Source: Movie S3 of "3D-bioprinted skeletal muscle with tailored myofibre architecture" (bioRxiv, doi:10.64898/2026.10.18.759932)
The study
The authors bioprint engineered skeletal muscle tissues from C2C12 mouse myoblasts in hydrogel around PDMS pillars, vary print path and pillar layout, and test fibre orientation and the response to electrical pulses.

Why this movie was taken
It tests an assembly of twelve separately printed tissues modelled on superficial facial muscles (frontalis, orbicularis, procerus, transverse nasalis, zygomaticus major, risorius; not labelled in the frames). After 14 days in differentiation medium they were taken off their pillars, placed in anatomical positions on a fibrin-coated, 3D-printed clear resin skull, glued at their insertion sites with fibrin and covered with medium. Two graphite electrodes in the dish deliver one bout of tetanic stimulation (1.5 V/mm, 4 ms pulses; 30 Hz is the tetanic rate given for the other tissues). Smartphone video, 24 frames per second, single view, no fluorescent marker; colours are not a readout. A title card comes first. No clock is printed; stimulus onset and playback speed are not stated. Scale bar 2 mm.

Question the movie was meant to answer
Do the tissues fixed on the skull move under electrical stimulation, and if so which ones, in what direction and how much?

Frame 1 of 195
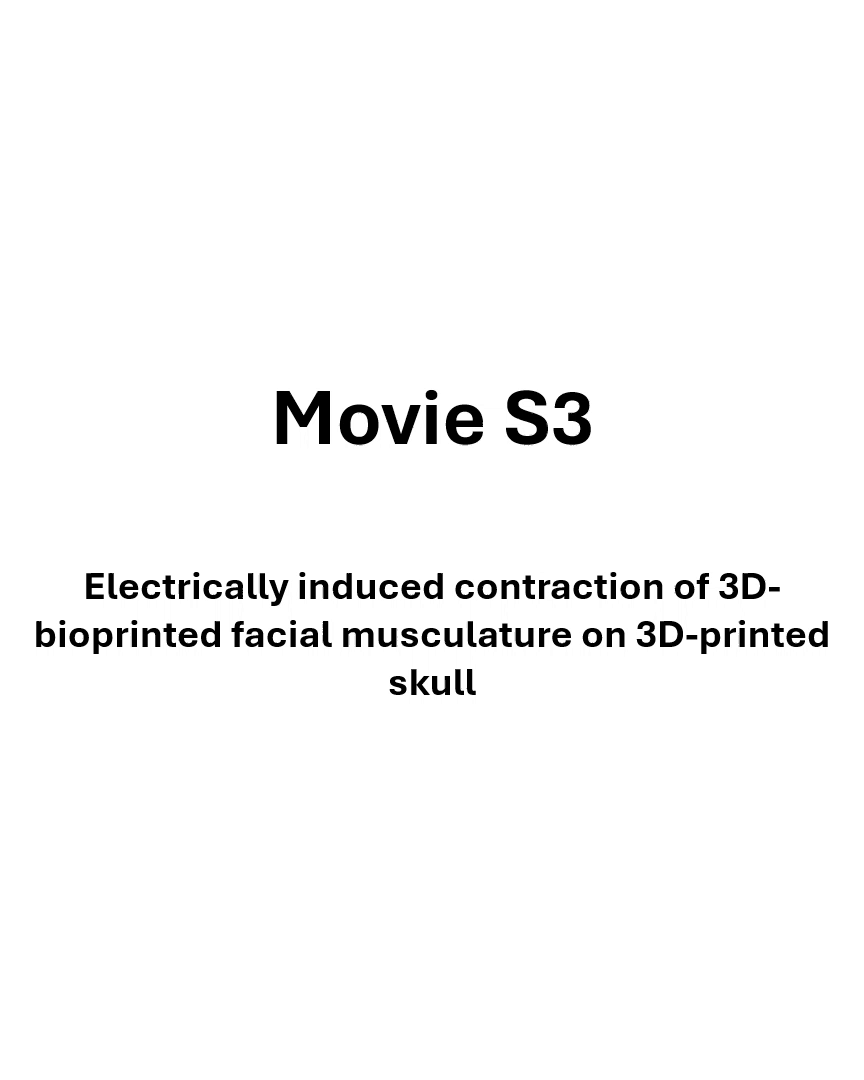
The muscles under test are twelve separate tissues printed from C2C12 mouse myoblasts, which in differentiation medium typically leave the cell cycle and fuse into multinucleated myotubes that assemble sarcomeres. They have no motor nerves, so the electrode field must depolarise the myotube membrane directly. In skeletal muscle generally, that depolarisation is sensed by Cav1.1, which opens RyR1 in the sarcoplasmic reticulum; the released calcium binds troponin and lets myosin pull on actin. Pulses at about 30 Hz, if used here, should arrive before each twitch has fully relaxed, so force sums toward a held contraction.

Force should follow the fibres: strap-like tissues such as zygomaticus or frontalis should shorten along their length, while a ring-like orbicularis should narrow its opening. Off their pillars, the tissues depend on fibrin glue for anchorage. A firmly held tissue could therefore develop tension with little movement, and a loose end could slide, so displacement will report force, attachment and load together. Fibre angle to the field may also make the responses unequal.

The tissues' present state is unknown, because this frame is only a title card. It announces "electrically induced contraction", but shows neither a resting baseline nor any movement yet.

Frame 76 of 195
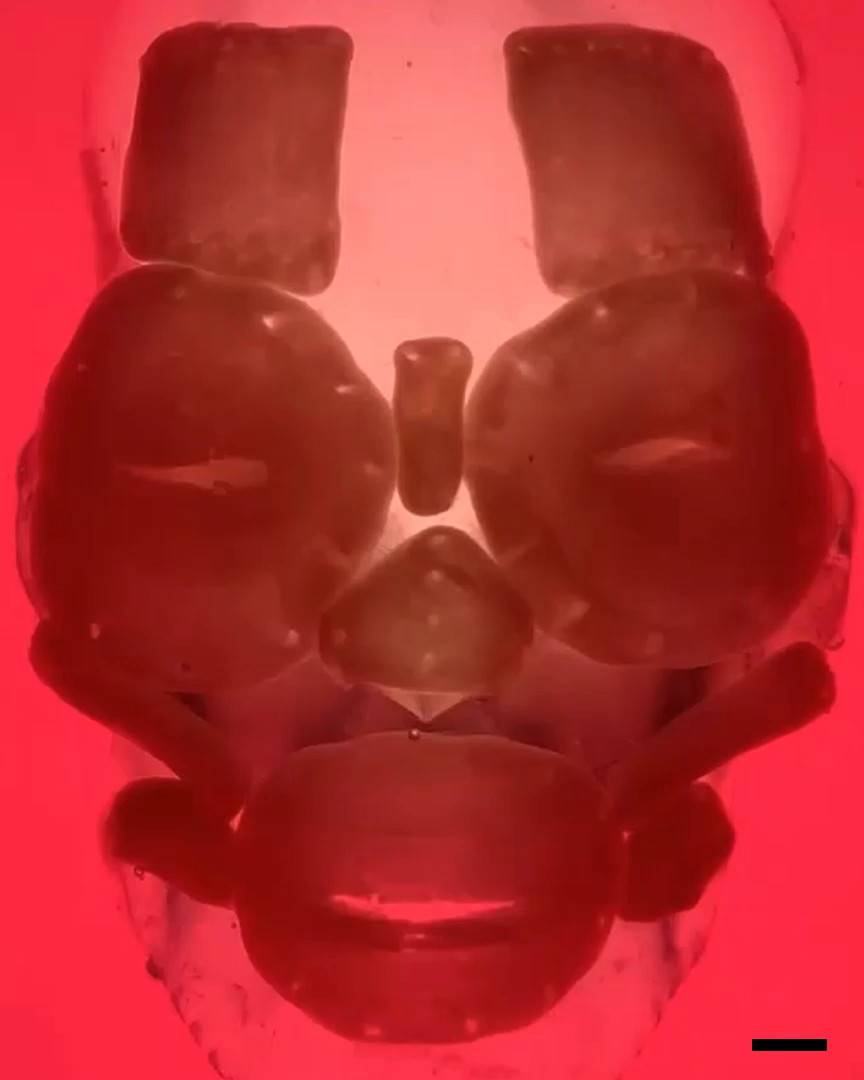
The engineered muscles now sit in their facial layout, but whether they are resting or already contracting cannot be told from this first view, so it serves only as a position reference. Paired frontalis sheets lie above two orbicularis oculi, with procerus and nasalis between them. Zygomaticus and risorius straps run to the corners of the orbicularis oris. That makes eleven outlines; the single diamond over the nose probably stands for the left and right transverse nasalis, which would bring the count to the twelve muscles named.

The narrow eye and mouth slits were probably set by the pillar layout and by cell traction compacting the gel over two weeks, so they are not evidence of stimulated closure. Small bright spots around the rings are probably former pillar sites.

If myotubes arc above and below each slit, their shortening should bring its margins together. Zygomaticus should pull the mouth corner up and outward, risorius mainly sideways. Touching neighbours could pass motion on, so a moving edge alone will not prove that its own tissue contracted.

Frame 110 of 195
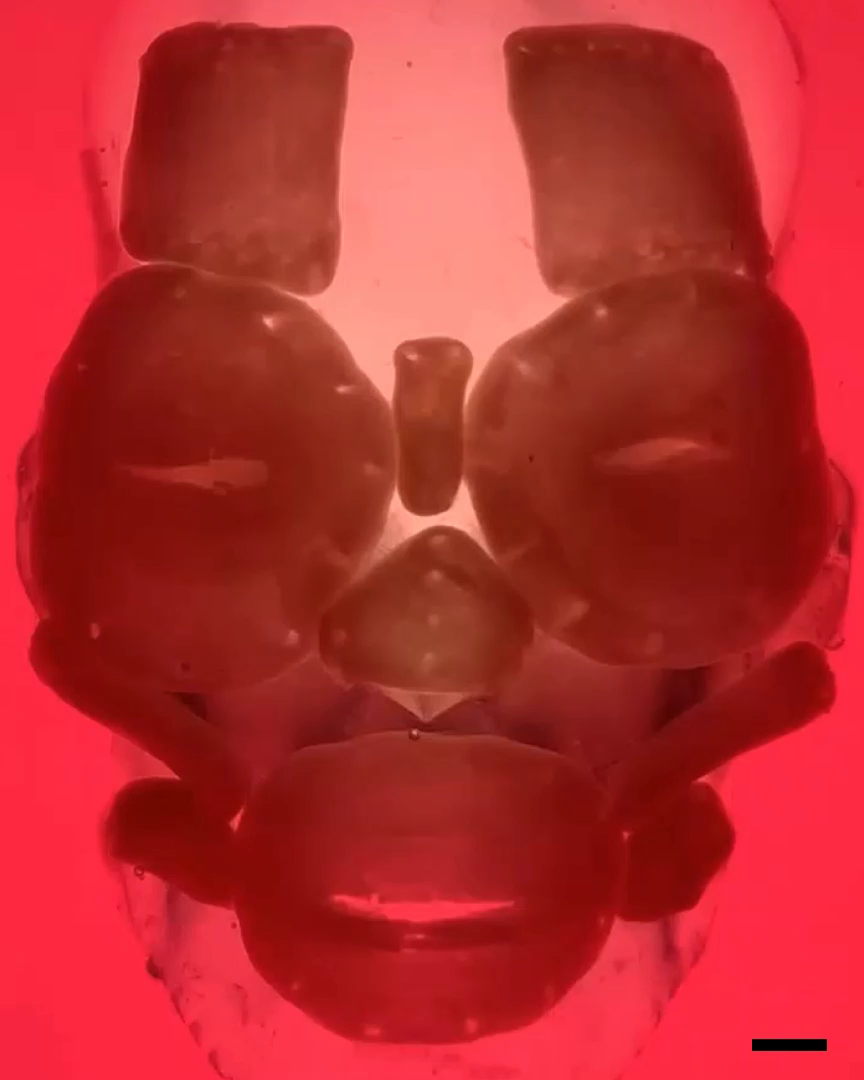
The engineered muscles cannot be judged over these 34 frames, about 1.4 s of playback, because one picture is held on screen until the last frame and the tissues are not being followed. The eye and mouth slits, the zygomaticus and risorius straps, frontalis, procerus and nasalis therefore look unchanged without that telling us that they were at rest.

The held picture still records a starting layout. Both zygomaticus straps reach the mouth corners, the two frontalis sheets meet the upper rims of the eye rings, and no tissue has floated off its place.

Whether the myotubes are polarised with calcium held in the sarcoplasmic reticulum, twitching spontaneously as cultured C2C12 myotubes sometimes do, or already tensed against the fibrin is open. The same goes for the glue: stillness in one repeated picture does not show that it holds. The first usable baseline can only come from frames in which the tissues are recorded live.

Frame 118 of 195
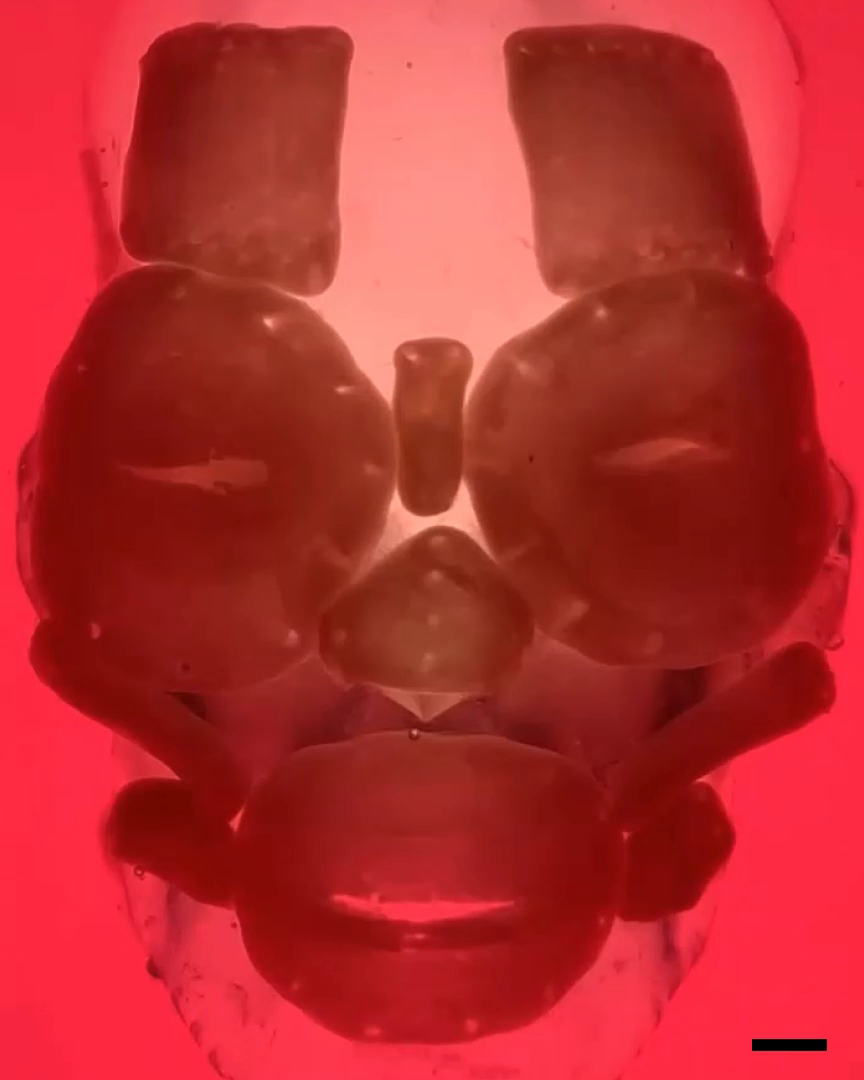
The engineered muscles are mechanically quiet over these eight frames, about a third of a second of playback and the first stretch in which they are recorded live. Neither orbicularis oculi narrows its slit or draws in its rim, the mouth ring keeps its opening, and the zygomaticus and risorius straps neither shorten nor pull on its corners. No tissue edge travels more than about 0.02 mm.

This short run is the true mechanical baseline. In cultured muscle, a twitch usually takes roughly a tenth of a second or more to rise and relax, so one large enough to move these tissues should have shown here if playback is real time. Contractions of scattered myotubes could still be too small to see, or be absorbed by the surrounding gel and glue.

Rest before the pulses is the likeliest state, with the myotubes polarised and calcium held in the sarcoplasmic reticulum. A steady, fully fused tetanus is not excluded, because stillness alone cannot separate relaxed myotubes from ones holding constant tension.

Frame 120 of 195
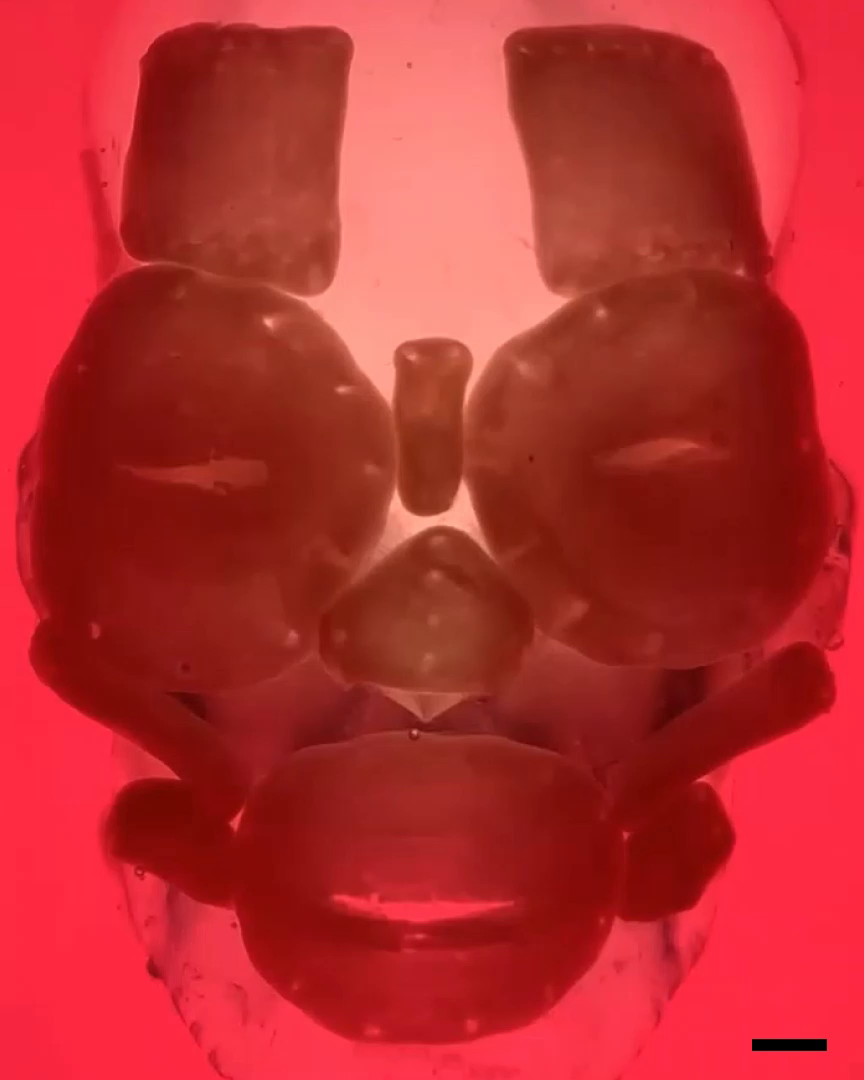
The engineered muscles show no resolvable contraction over these two frames, about 0.08 s of playback. Next to the mouth, the zygomaticus strap keeps its length and angle, the risorius keeps its outline and its narrow gap from the mouth ring, and the corner of the orbicularis oris is not pulled outward. The eye slits, frontalis, procerus and nasalis also hold their place.

This interval is about as long as the rising phase of a twitch in cultured muscle, so it is too short to rule out a response that has just begun. In muscle generally, the membrane depolarises and calcium is released within milliseconds, but tissue shortening lags while cross-bridges stretch the compliant matrix and attachments. The myotubes are therefore most likely still at rest, or possibly in this latent phase. Nothing here distinguishes these from a steady tetanus, and no stimulus onset can be assigned.

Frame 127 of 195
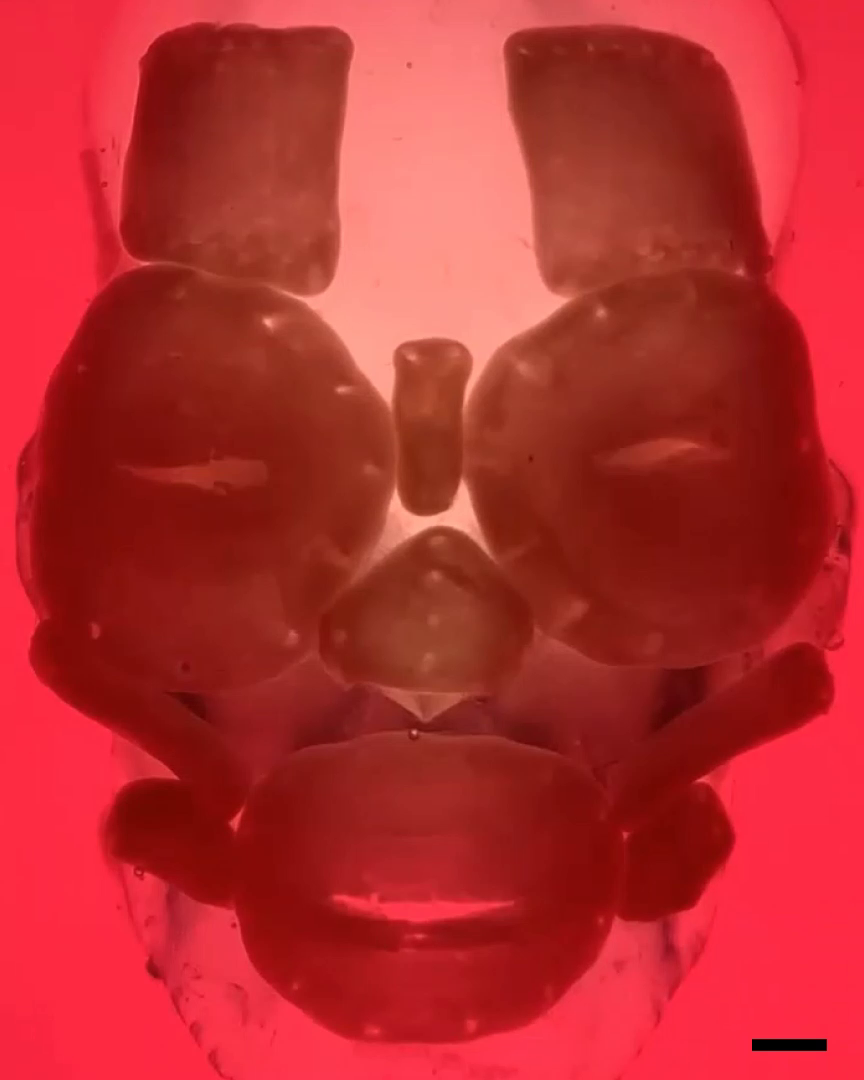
The engineered muscles stay at rest for almost all of these seven frames, about 0.3 s of playback, and then give the first sign of contraction in the last one. In that frame the left zygomaticus draws its outer end toward the mouth by about 0.03 mm. The top of the left frontalis, the top of procerus and the lower rim of the mouth ring each shift inward by roughly 0.015 to 0.02 mm. Each step is tiny, but all exceed the steadiness of the frames before, and all point the way each tissue would shorten.

A start shared by separate tissues within one frame is hard to explain by spontaneous twitching, which would be independent in each, and it fits a field stimulus reaching all of them at once. In skeletal muscle generally, depolarisation and calcium release take milliseconds, so the tissues probably received their first pulse within this frame or just before it, and cross-bridges are only beginning to take up slack in the matrix and attachments.

The eye slits, mouth slit and risorius show nothing clear. Because the preceding frames are still, rest rather than a latent or held contraction is the better reading for them.

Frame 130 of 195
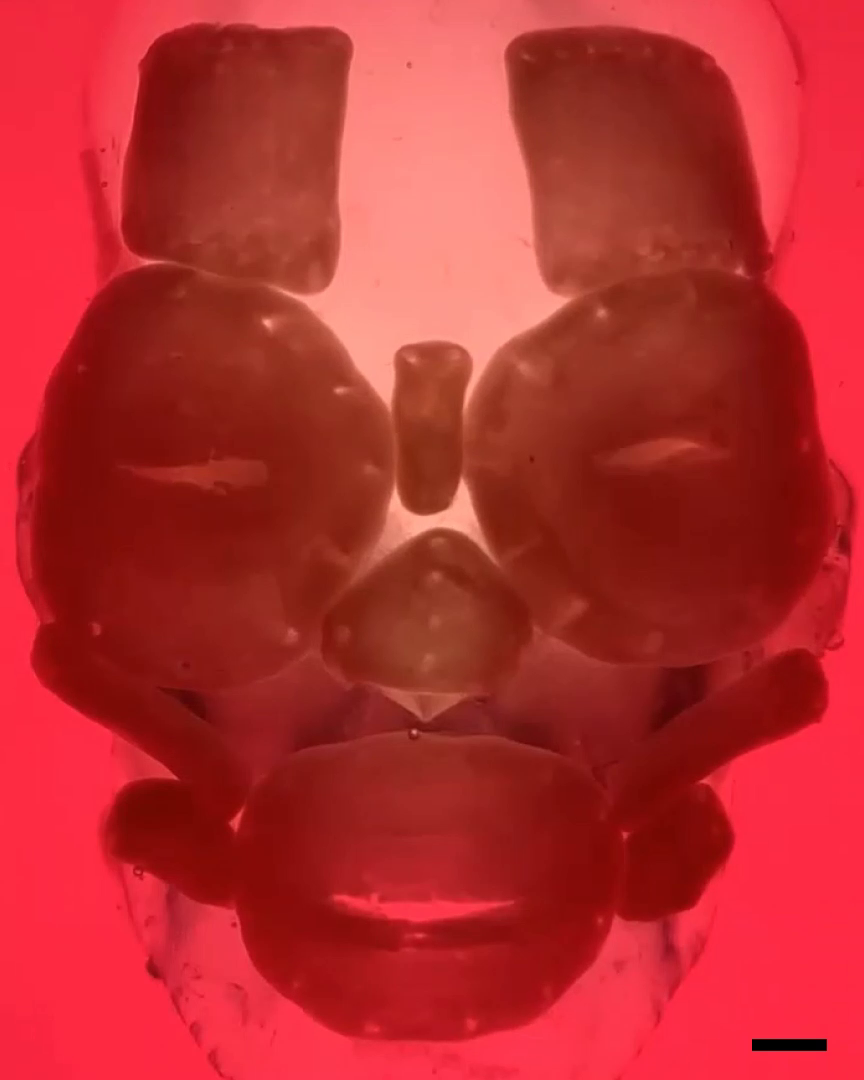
The engineered muscles now contract together, almost certainly in response to the pulses. The left zygomaticus draws its outer end inward and down toward the mouth by about 0.24 mm, the right one by about 0.09 mm. Procerus lowers its top by about 0.09 mm, and nasalis pulls in both lateral corners by 0.05 to 0.1 mm. Frontalis responds too: the left sheet lowers its upper edge by nearly 0.1 mm, while the right one lifts its lower outer corner off the eye ring by a similar amount. The lower rim of the mouth ring rises by about 0.07 mm and the eye-ring rims move in slightly less. The skull stays put, so this is not drift of the whole view.

About two thirds of the travel comes in a single frame, then it slows. Shared timing across tissues suggests one field trigger, with calcium release and cross-bridge pulling probably following within milliseconds.

The zygomaticus inner ends barely move, so the straps pull in their freer outer ends rather than lifting the mouth. The rings contract at their rims without visibly closing the slits, and risorius hardly moves, perhaps because of firmer anchorage or stiffness. The earlier stillness now reads as rest, not a held tetanus.

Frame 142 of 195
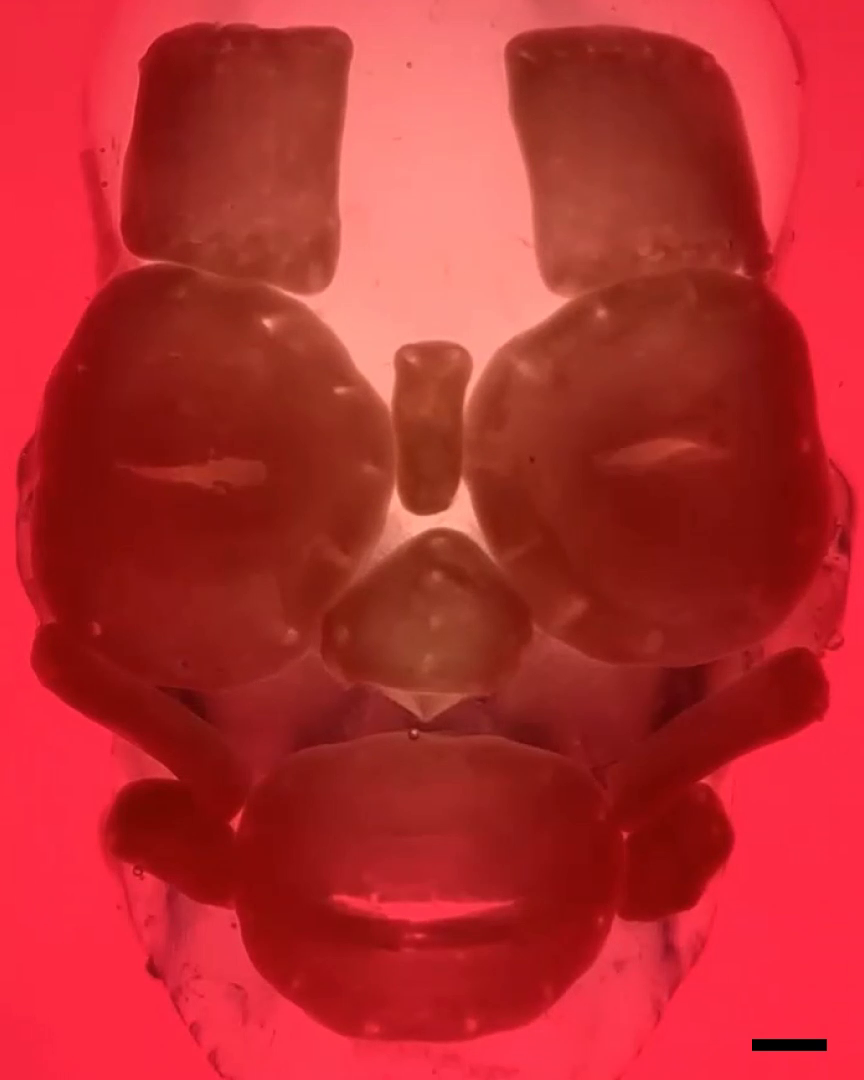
The shortened muscles hold their contraction, for about half a second of playback, but not at constant length. They reach their shortest within the first few frames, then sag slowly. The left zygomaticus gives back about 0.04 mm of its 0.25 mm by the end, and nasalis, procerus and the lower rim of the mouth ring a similar fraction of roughly 15 to 25%. The left frontalis yields a little more, while the right zygomaticus keeps about nine tenths.

A single twitch in cultured muscle would normally have largely relaxed by now, so the hold fits a fused tetanus if playback is real time. Repeated pulses probably keep releasing calcium faster than SERCA pumps clear it, so cross-bridges keep cycling against the stretched matrix and glue. The sag suggests that force is fading, perhaps because calcium release or membrane excitability declines during the train, letting the stretched attachments pull back. No ripple at the pulse rate is visible, but 24 frames per second could not resolve one near 30 Hz.

An attachment that slipped could also stay displaced without continuing force; recoil after the pulses would argue against that. The eye and mouth slits still do not close, and risorius shows little shortening.

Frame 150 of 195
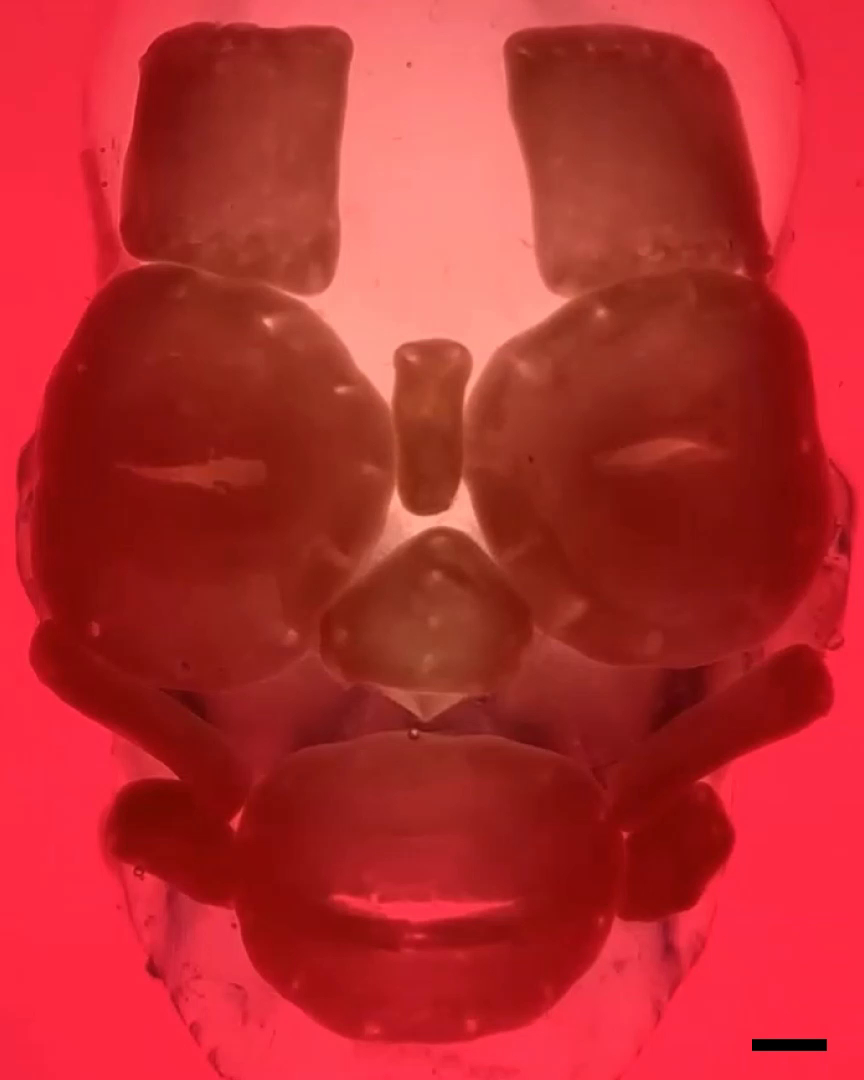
The engineered muscles now relax. After holding for two more frames, all of them begin to lengthen together. The left zygomaticus outer end moves back outward and up by about 0.12 mm, the right one by about 0.07 mm. The upper edge of the left frontalis rises by about 0.06 mm, procerus regains about 0.05 mm, and the lower rim of the mouth ring drops back by about 0.03 mm. Nasalis spreads its corners by only 0.02 to 0.03 mm and lags the rest. About half of the zygomaticus return comes in one step, followed by slower creep, while the skull stays still.

Simultaneous release in separate tissues suggests that the pulses stopped, rather than that each tissue tired independently. SERCA then probably pumps calcium back into the sarcoplasmic reticulum, cross-bridges detach, and the stretched matrix and attachments pull the tissues back. The slow tail could reflect viscous gel or residual calcium.

This recoil argues against a slipped attachment as the main cause and supports an active hold of roughly 0.7 s in playback time. Return is incomplete: the left zygomaticus keeps about a third of its peak shortening and nasalis nearly half, while the left frontalis is closest to its start. The slits and risorius show no clear change.

